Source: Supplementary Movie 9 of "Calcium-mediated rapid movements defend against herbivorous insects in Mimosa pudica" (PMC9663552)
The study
The authors made transgenic M. pudica expressing the calcium sensor GCaMP6f, then touched or wounded leaves while imaging cytosolic calcium and recording electrical signals, with and without drugs that interfere with calcium.

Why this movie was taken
It is the control for a leaf treated with 50 mM of the calcium channel blocker La3+; this leaf did not get La3+. Left: GCaMP6f fluorescence in false colour (warmer colours are brighter; brighter when calcium rises) in a cut leaf lying upside down under a stereomicroscope. Two recording electrodes touch the rachilla, the axis bearing the leaflets. A white arrow labelled "wounding" is at the top; in this study leaflets were wounded with dissecting scissors. Right: plots against time after wounding, with calcium (ΔF/F0) in red shades for two measured regions and surface potential (mV) in blue shades for two electrodes. Fluorescence was acquired every 0.2 s; the printed clock runs from 0.0 to 59.8 s. No scale bar is visible in the frames supplied.

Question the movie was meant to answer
What happens to calcium, surface potential and the leaflets after wounding, where and when?

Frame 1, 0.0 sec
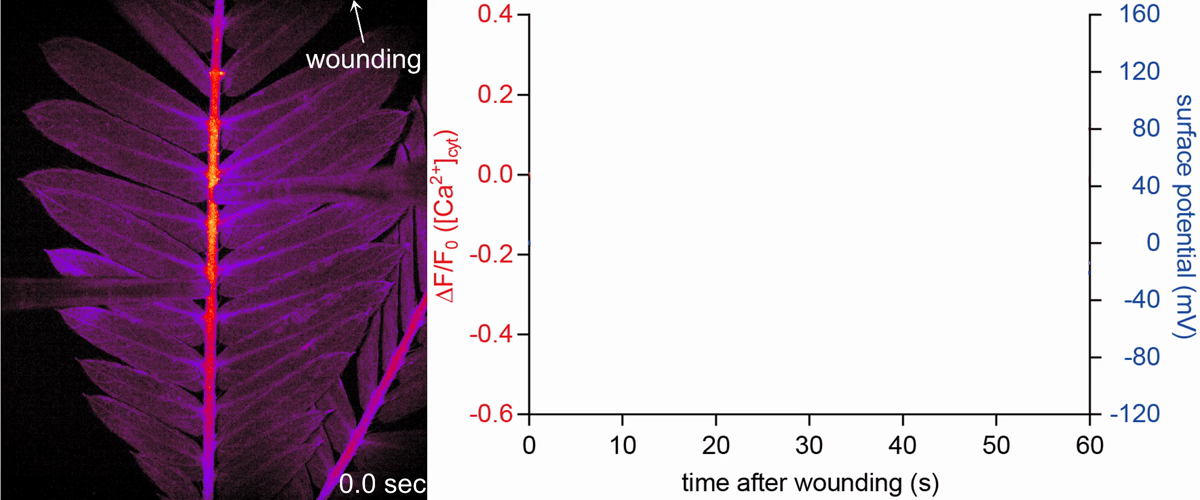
The leaf is close to rest, its paired leaflets spread along the rachilla, whose vascular strands link them. Each leaflet joins the axis at a small motor organ, the tertiary pulvinus. Earlier work on Mimosa shows that wounding sends electrical signals along the vasculature. When these excite the pulvinus, its motor cells on one side lose ions, then water and turgor, and the leaflet folds toward the upper leaf surface, which here faces away from the viewer. Calcium entering the cytosol is thought to help trigger that ion loss (PMC7284940).

GCaMP6f reports cytosolic calcium, while two electrodes, seen as dim bands reaching the rachilla from opposite sides at different distances from the wound, record surface potential. With no La3+ to block calcium channels, the leaf shows the normal response: whether calcium and voltage change together, in what order along the axis, and whether folding follows.

At 0.0 s the leaflets are open along both axes in view, except for two on one side of the wound-side end, which already tilt up and out of focus, probably jolted by the cut. The plots hold no traces yet. The rachilla, leaflet bases and veins already outshine the blades, but this is raw fluorescence, so thicker tissue or more sensor could explain it as well as higher resting calcium. The cut itself lies beyond the field, near the tip of a leaflet whose base is in view, so any signal must travel in.

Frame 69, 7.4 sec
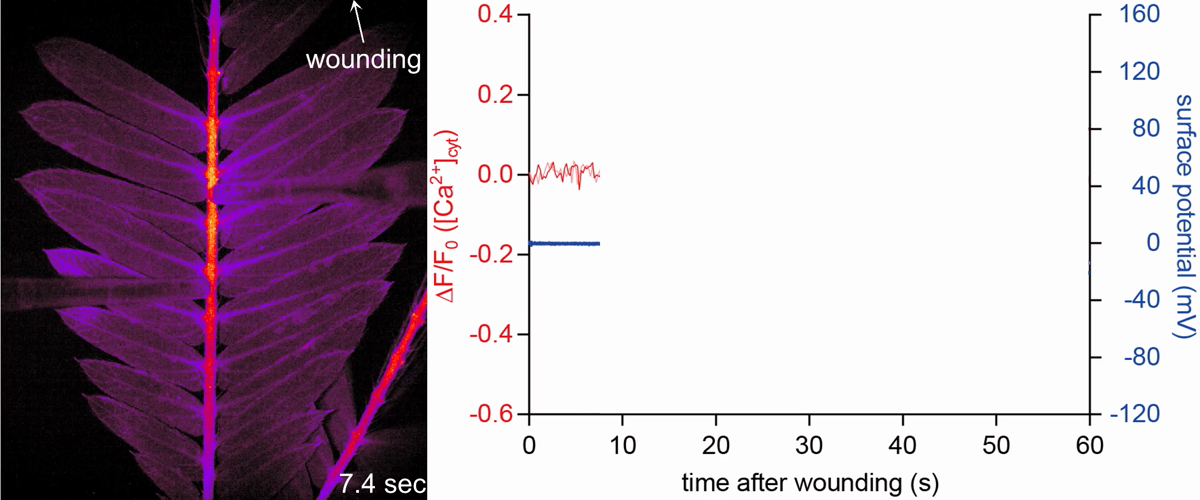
The wound signal has not yet reached the recorded stretch of the main rachilla, but other parts of the leaf are already responding. At the main axis's wound-side end, two neighbouring leaflets on one side finish swinging up edge-on within about two seconds, while the leaflets across the axis and the pairs below stay open. Their pulvini were probably excited by the jolt of cutting, because no calcium rise runs along the axis there. The leaflet that the arrow follows, probably the wounded one, shows no clear brightening at its base yet.

From about 5.6 s, a calcium wave runs down the neighbouring rachilla from where it enters the field toward its base. It brightens the axis while leaflets at the same level are still open, and they fold within a few tenths of a second. Brightening therefore leads folding, so uncovering of the axis does not explain it; this fits a wave exciting successive pulvini. The two axes converge below, so the signal may be heading for their shared base. How it entered this pinna cannot be seen; the scissors may have touched it.

Both calcium traces only flicker around zero and both potentials stay at 0 mV, a steady resting baseline.

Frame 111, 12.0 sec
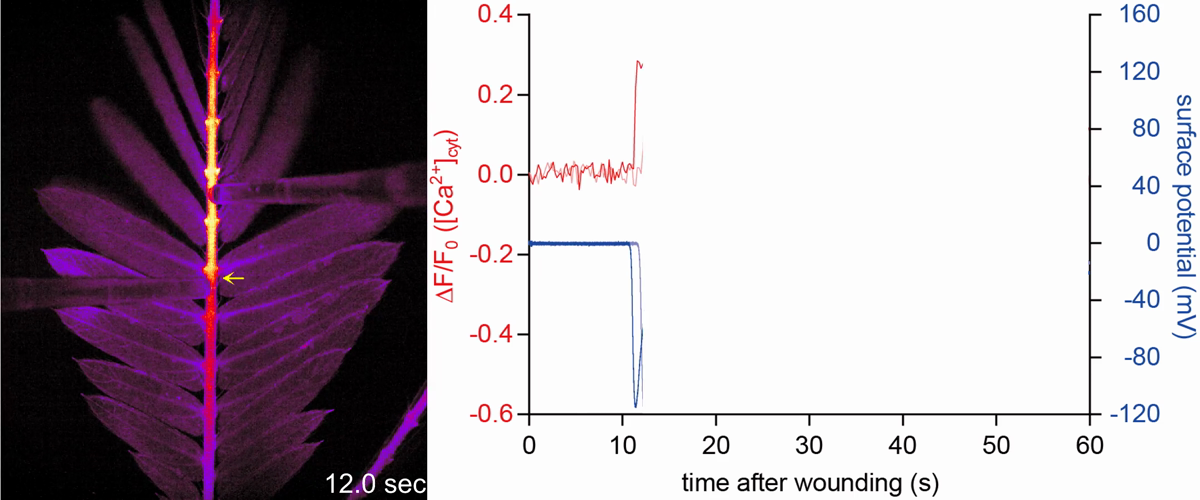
The wound signal now enters the main rachilla through a leaflet and spreads along it as a calcium wave. From about 8 s, GCaMP6f brightens along the midrib of the leaflet the arrow follows, creeping toward its base at roughly a third of the speed later seen in the rachilla. This slow passage helps explain the 10 s delay. At about 10.2 s the rachilla lights up at that leaflet's node, and the wave leaves in both directions, toward the pinna tip and toward the electrodes. The front passes the nearer electrode around 11.1 s and nears the farther one by 12.0 s. It covers similar distances in equal times, which suggests cells regenerate the signal rather than calcium simply diffusing. This wave did not climb from the base shared with the neighbouring axis.

Voltage travels with it. The first electrode drops to about -115 mV within a second and is already recovering, as expected if cells beneath depolarise in an action-potential-like event; the second falls almost a second later. Calcium at the first region jumps to about 0.28, while the second just begins rising. Each voltage drop starts slightly earlier, but the regions that match the calcium traces lie just beyond each electrode, and sensor lag could add to the difference.

Leaflet pairs behind the front fold in sequence while those ahead stay open, so the passing signal probably excites each pulvinus, with turgor loss following within a second.

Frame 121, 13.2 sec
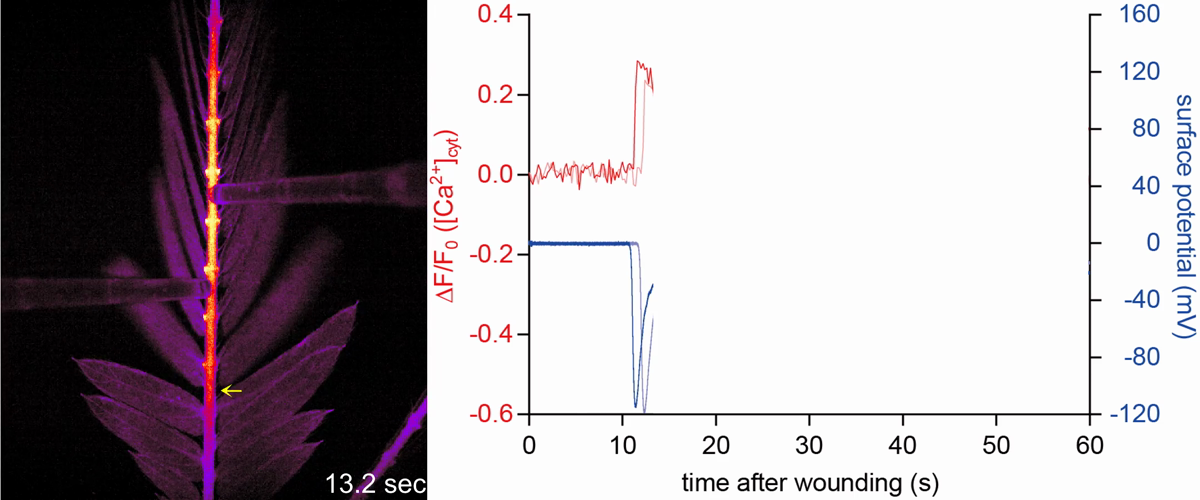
The calcium wave passes the second electrode and keeps travelling away from the wound without slowing, advancing about two leaflet pairs per second. A front that holds its speed strengthens the case for regeneration by each stretch of rachilla. The tissue it enters looks less bright than that behind, but this is raw signal, and the second region still reaches about 0.23, near the first.

The second electrode falls to about -120 mV, roughly 0.9 s after the first, and is already recovering to about -50 mV. At the first region, voltage has largely returned, to about -30 mV, while calcium has slipped only slightly from its peak. The cells probably repolarise by ion fluxes faster than pumps clear calcium, though slow GCaMP6f decay would add to the lag.

Leaflets start to rise within a few tenths of a second of the front reaching their pulvini, and pairs ahead stay open. This tightens the earlier one-second estimate and suggests rapid local ion and water loss from motor cells.

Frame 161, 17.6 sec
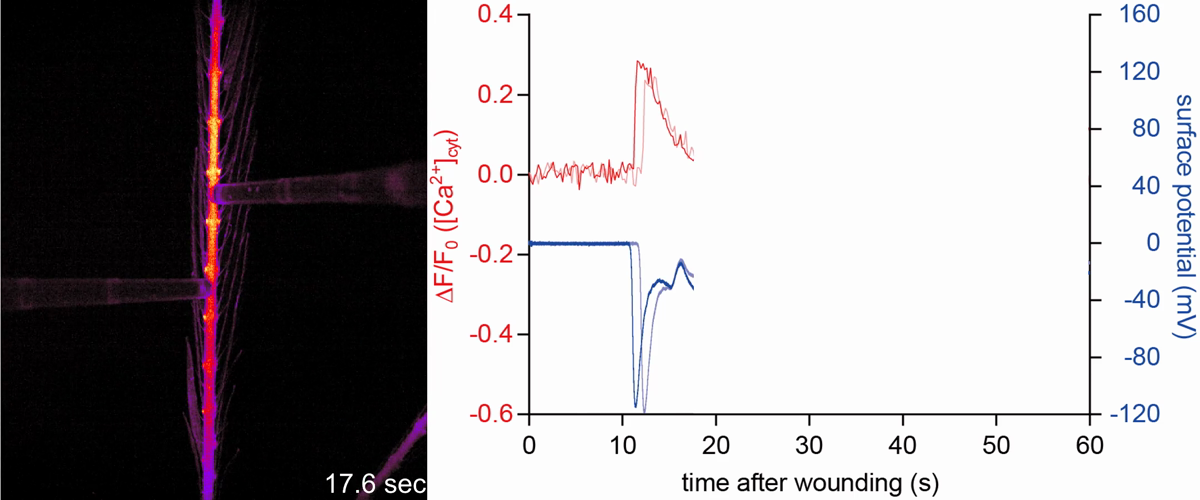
The calcium wave has run out of the recorded rachilla, and most of the tissue behind it is recovering while its leaflets stay shut. The front holds its pace to the end of the view, reached by about 14.5 s, and the last pairs rise behind it. Most close within about a second, though one leaflet near that end is still turning edge-on at 17.6 s.

Calcium falls by half in roughly 3 s and is near 0.05 in both regions, probably as pumps return it to stores and the cell exterior. Folding outlasts the calcium rise, so calcium could serve as a brief trigger, with reopening waiting for slower ion and water uptake. On the wound side of the first electrode, however, calcium never clears: its decline stops near 16 s and it begins to climb again, so a second response is starting there.

Voltage stalls near -30 mV, so repolarisation is incomplete. Both electrodes then rise together to about -13 mV near 16.3 s and slip back, with no matching calcium change in the two measured regions. Lacking the earlier 0.9 s lag, this bump is unlikely to be a second travelling wave; the signal reaching tissue near a shared reference electrode, or leaf movement, could explain it.

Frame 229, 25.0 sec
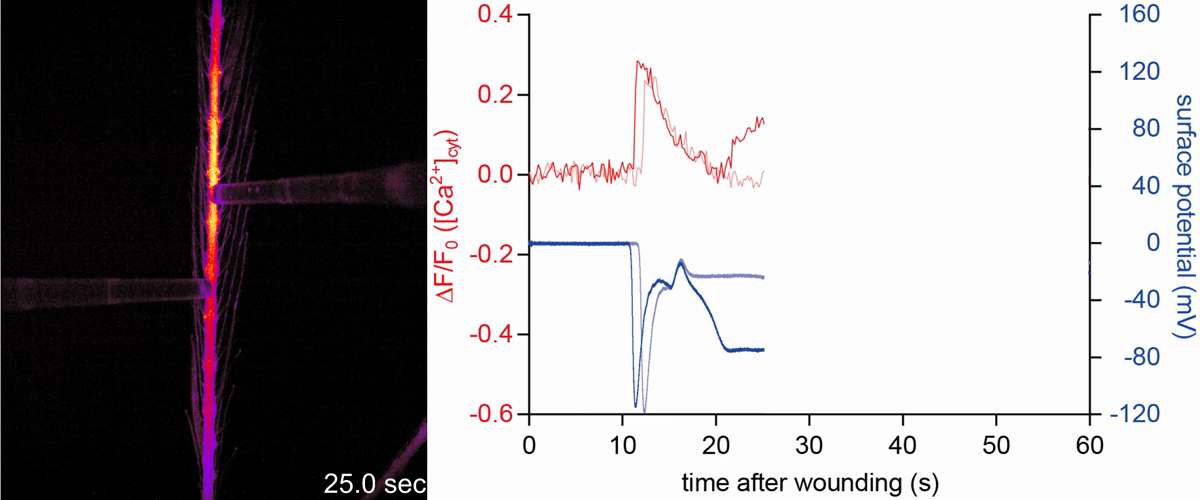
A second, slower response now moves down the rachilla from the wound side while tissue farther along recovers. From about 16.3 s, the first electrode slides from -13 to roughly -75 mV by 21 s and holds there; the second settles near -23 mV. This split points to a local change, not a shared reference shift. The renewed calcium rise, already under way on the wound side, reaches the near edge of the first electrode at about 18 to 19 s and emerges beyond it near 21 s, where the first region turns up from baseline and reaches about 0.14. The calcium front thus passes beneath this electrode while its voltage is falling; the trace rises late because the region that matches it lies just past the electrode. The second region settles at or slightly below baseline.

In Mimosa, wounding can send a slower variation potential besides the action potential, thought to be linked to stimulating chemicals flowing in the xylem (PMC7284940). That probably explains this pair, though electrode drift or tissue movement could contribute. Calcium and voltage travel together too closely here to say which starts the other.

Leaflets stay shut; the last one near the far end finishes turning edge-on around 20 s.

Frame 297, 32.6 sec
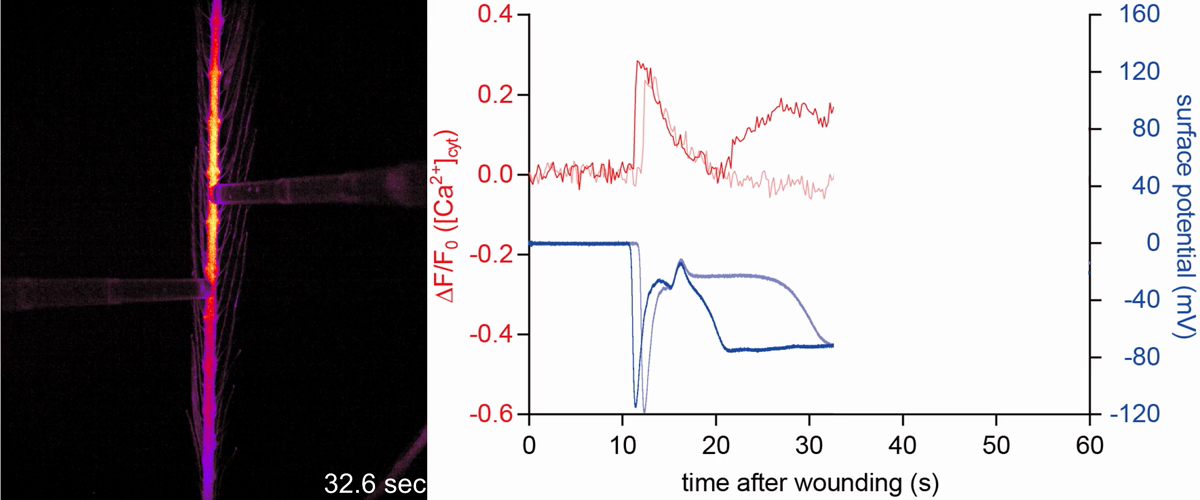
The slow second signal has now reached the farther electrode, so it is travelling along the rachilla rather than staying near the first electrode. From about 25 s the second electrode slides from -23 mV, fastest near 30 s, and levels off near -72 mV by about 32 s, matching the first. Its fall trails the first electrode's by roughly 10 s, against 0.9 s for the early wave, so this signal moves about ten times slower. Repetition in order, with a similar shape, makes electrode drift less likely and fits a variation potential, perhaps spread by wound chemicals moving in the xylem.

A sharp calcium front crosses the tissue between the electrodes at that same slow pace. It reaches the near edge of the second electrode at about 29 s and emerges beyond it near 32 s, so the front passes beneath as the voltage falls fastest. The second region, just past the electrode, is therefore only now starting to turn up. Its dip slightly below baseline is probably fluorescence loss rather than falling calcium, because axis farther along that shows no second rise sags in the same way.

Calcium in the first region climbs to about 0.18 near 27 s and then holds around 0.15, a sustained rise unlike the early spike.

Leaflets remain shut.

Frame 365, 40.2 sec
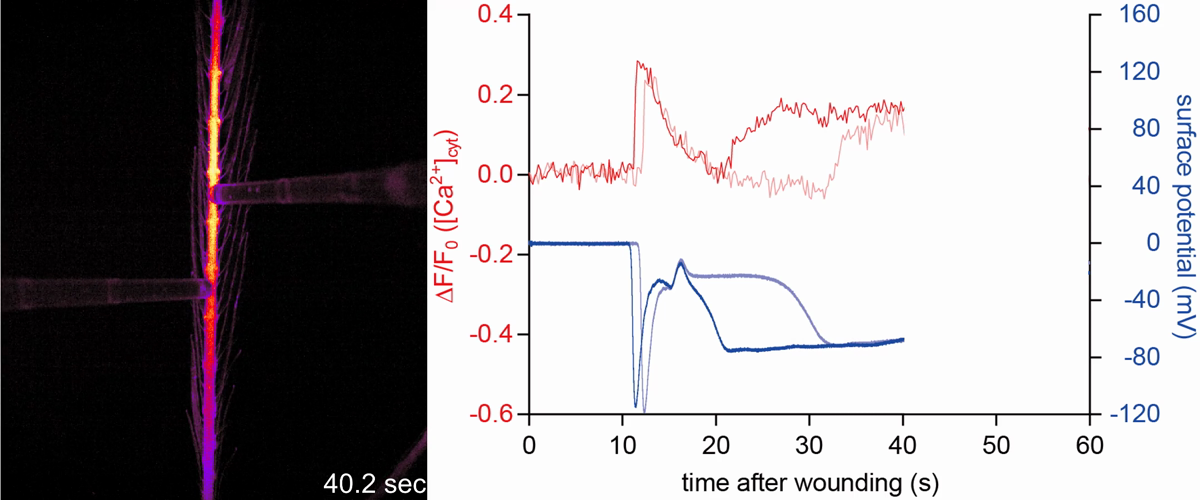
The second calcium rise has now passed the farther recording site and is advancing beyond it. Calcium in the second region turns up near 32 s, climbs to about 0.08 within two seconds and then more slowly to about 0.14, while the rachilla brightens for about one and a half leaflet pairs past that electrode. It trails the first region by roughly 11 s, close to the slow voltage lag, so calcium and voltage probably belong to one travelling response.

Both traces show calcium turning up as voltage finishes falling, but the regions that match them lie just downstream of each electrode, and a surface electrode also senses nearby tissue before the front arrives. The order therefore does not show that depolarisation precedes calcium entry; spreading wound chemicals could raise both at once.

The first region holds near 0.16, so calcium entry or release still balances removal. Both potentials creep together to about -67 mV, either early repolarisation or a shared reference drift. Leaflets were already shut, so the movie cannot show whether this slow signal would fold them.

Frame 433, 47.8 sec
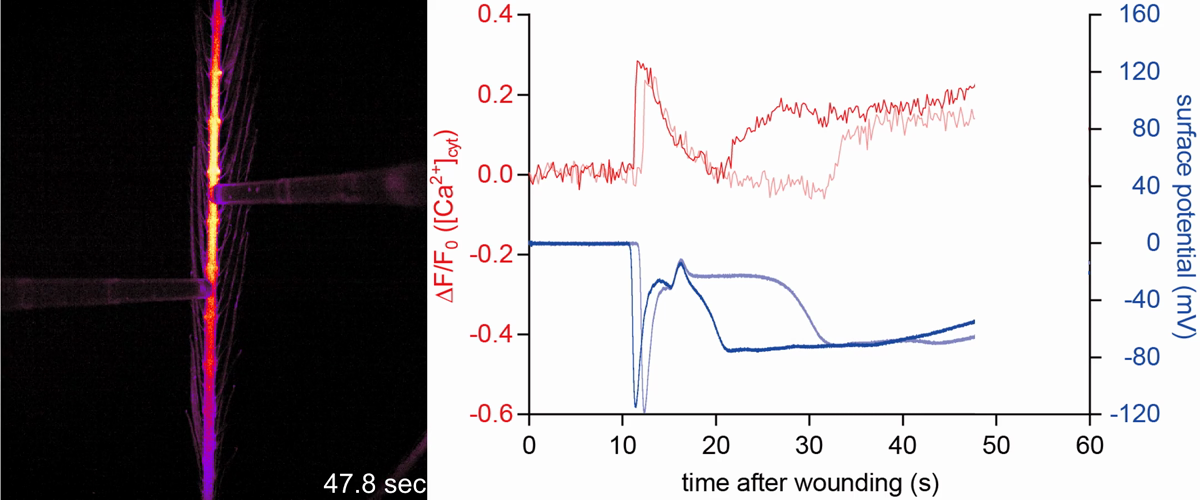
The slow calcium front now slows and dies out, while the tissue at the first electrode starts to recover its voltage. The front moves less than half as fast as it did between the electrodes, weakens, and stops by about 46 s roughly two leaflet pairs past the second electrode. The rachilla beyond, which the early wave crossed at full pace, shows no second rise. A signal that fades with distance fits a wound chemical that is diluted or losing its driving flow rather than one each stretch regenerates; variation potentials elsewhere also slow with distance (PMC5601289).

From about 41 s the first electrode pulls away from the second, rising from -67 to about -55 mV. The second dips to roughly -70 mV near 44 s, then turns up to about -65 mV. This split makes a shared reference drift a poor explanation for most of the rise. Recovery is led by the site that depolarised first, probably as proton pumps restart, though changing electrode contact could contribute.

Calcium in the first region rises from about 0.16 to 0.22, and the second holds near 0.14 to 0.15. Calcium increasing during apparent repolarisation weakens depolarisation as its sole driver; continued supply of wound chemicals or slowed calcium removal could sustain it. Leaflets remain shut, with no reopening yet.

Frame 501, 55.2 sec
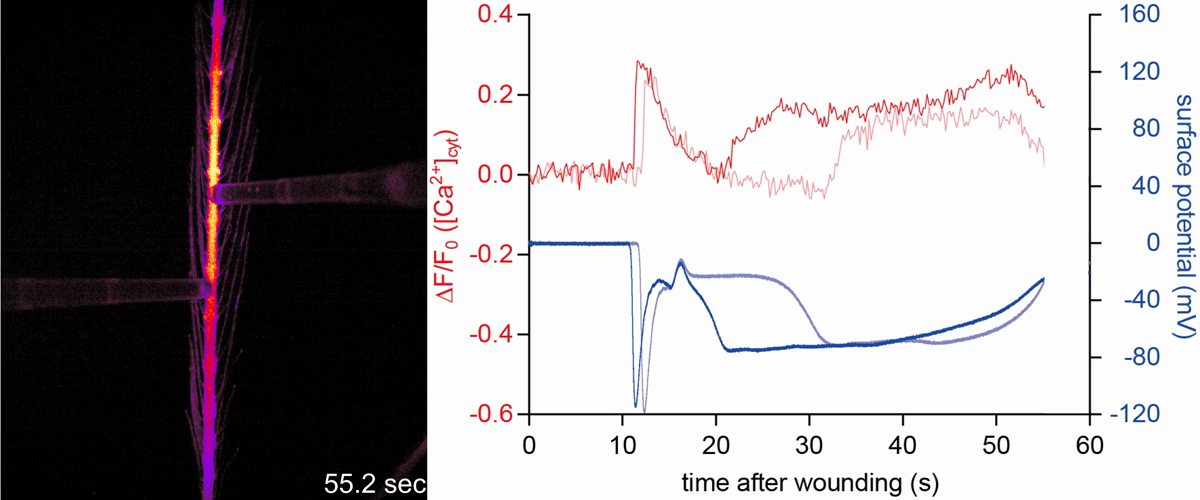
The rachilla is now ending its slow wound response, with calcium and voltage both returning toward rest. Calcium in the second region leaves its 0.15 plateau near 51 s and drops to about 0.03, while the first region peaks near 0.26 around 52 s before falling to about 0.17. Removal by pumps probably now outpaces entry or release.

The raised zone shrinks from both ends. Calcium is half lost by about 52 s at the far margin, the last part to have responded, and by about 52 to 53 s near the wounded leaflet's node, while the stretch around the electrodes holds on longest. Tissue at the far margin stays raised for only about 12 s, the second region for roughly 18 s and the first for about 30 s. Recovery therefore does not repeat the travelling order. A weaker stimulus at the far margin could explain its early loss, but not the early fall at the wound-side end, so fading supply of the wound signal or a change shared along the axis is also needed.

Voltage recovery, already under way, speeds up at both sites. The second electrode climbs faster and nearly catches the first, at about -27 and -25 mV, though a shared reference change may add to this rise.

Leaflets remain shut, so tissue signals recover well before any reopening.

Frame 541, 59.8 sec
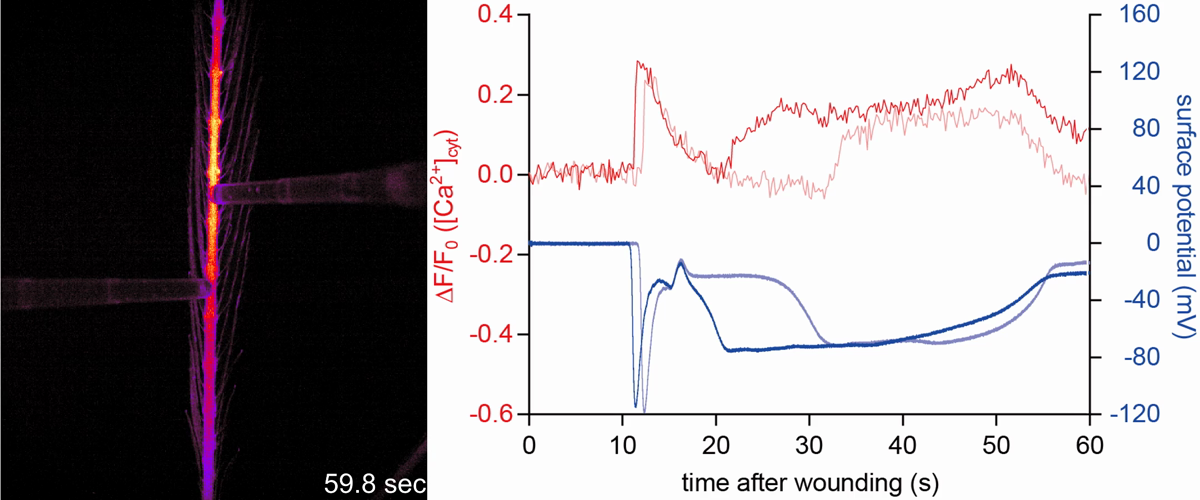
The rachilla finishes repolarising from the slow signal before it has cleared all its calcium. The second electrode overtakes the first near 56 s, and by about 57 s both level off, at roughly -14 and -21 mV. These are close to the potentials before the slow falls, so the variation-potential-like response is largely over; the remaining offset from 0 mV could be lasting depolarisation or electrode drift. The falls began about 10 s apart but the recoveries end together. Calcium, which does not depend on the reference electrode, also declined within about 4 s along a stretch the slow front took some 25 s to cross. A cause shared along the tissue therefore probably contributes, rather than the reference alone.

Calcium in the second region returns to baseline or just below by about 58 s, while the first slows near 0.1 and the rachilla stays brighter there and toward the wounded leaflet's node. Calcium still raised at a steady potential suggests the two recover by partly separate processes.

Leaflets stay shut more than 40 s after folding; in Mimosa, reopening typically takes minutes. Whether calcium is needed for folding must come from the La3+ leaf.

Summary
The rachilla carries wound signals to the tertiary pulvini, whose motor cells fold the leaflets by losing ions, water and turgor. Calcium first crept down the midrib of the leaflet marked as wounded and entered the rachilla at that leaflet's node at about 10.2 s. From there a fast calcium wave ran both toward the pinna tip and toward the electrodes. Voltage fell to about -115 mV at the first electrode, then to -120 mV at the second 0.9 s later, while calcium rose to about 0.28 and 0.23. The steady front suggests that each stretch regenerates the signal, as in an action potential. Leaflets folded in sequence behind it, mostly within a second, and stayed shut.

Calcium in the measured regions returned close to baseline by about 20 s. A second response, about ten times slower, then lowered voltage to roughly -75 mV at the first electrode by 21 s and -72 mV at the second by 32 s, as a sustained calcium front passed beneath each. This front slowed and died out by about 46 s, two leaflet pairs past the second electrode. It resembles a variation potential, probably spread through the xylem. By 57 s voltage had levelled off between -14 and -21 mV; calcium had recovered at the second region but not at the first.

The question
The movie answers clearly for the recorded stretch of this one leaf. A calcium wave and a large transient voltage drop travel together from the wounded leaflet's node from about 10.2 s, reaching the first electrode and then the second, and leaflets fold in the same order (13.2 s frame, against rest at 0.0 s). A slower voltage fall and calcium rise repeat that order between about 16 and 34 s (25.0 and 47.8 s frames), fade with distance, then decline by 59.8 s with leaflets still shut. It does not settle which comes first, because the regions matching the calcium traces lie just beyond each electrode and electrodes also sense nearby tissue. It cannot show that calcium causes folding. In the paper's La3+-treated leaf with the same layout (Supplementary Movie 11), neither signal nor folding appeared along the axis over 60 s; calcium and voltage were lost together there, so that comparison does not separate them.

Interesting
First, the two waves behave differently with distance. The fast wave holds its speed to the end of the view, while the slow one slows, weakens and stops. A regenerated signal followed by a diluting wound chemical would give this pattern. The stall is clear, the cause uncertain. Applying candidate chemicals such as glutamate to the xylem, or varying wound size and transpiration, would test it.

Second, recovery does not repeat the travelling order. Slow calcium is lost from both ends of the raised zone at about 52 to 53 s and last around the electrodes, at about 55 to 56 s, while both voltages level off together. Fading supply of the signal or a change shared along the axis may end the response. I am moderately sure for calcium. Graded wounds and separate reference placements would help.

Third, the neighbouring rachilla carried its own calcium wave toward its base from 5.6 s, some 4 s before the main axis responded, and brightened before its leaflets folded. Slow passage through the wounded leaflet probably delayed the main axis; how the neighbour was excited, perhaps by touch of the scissors, is unseen. Imaging the whole leaf, with the neighbouring pinna shielded from contact, would test it.

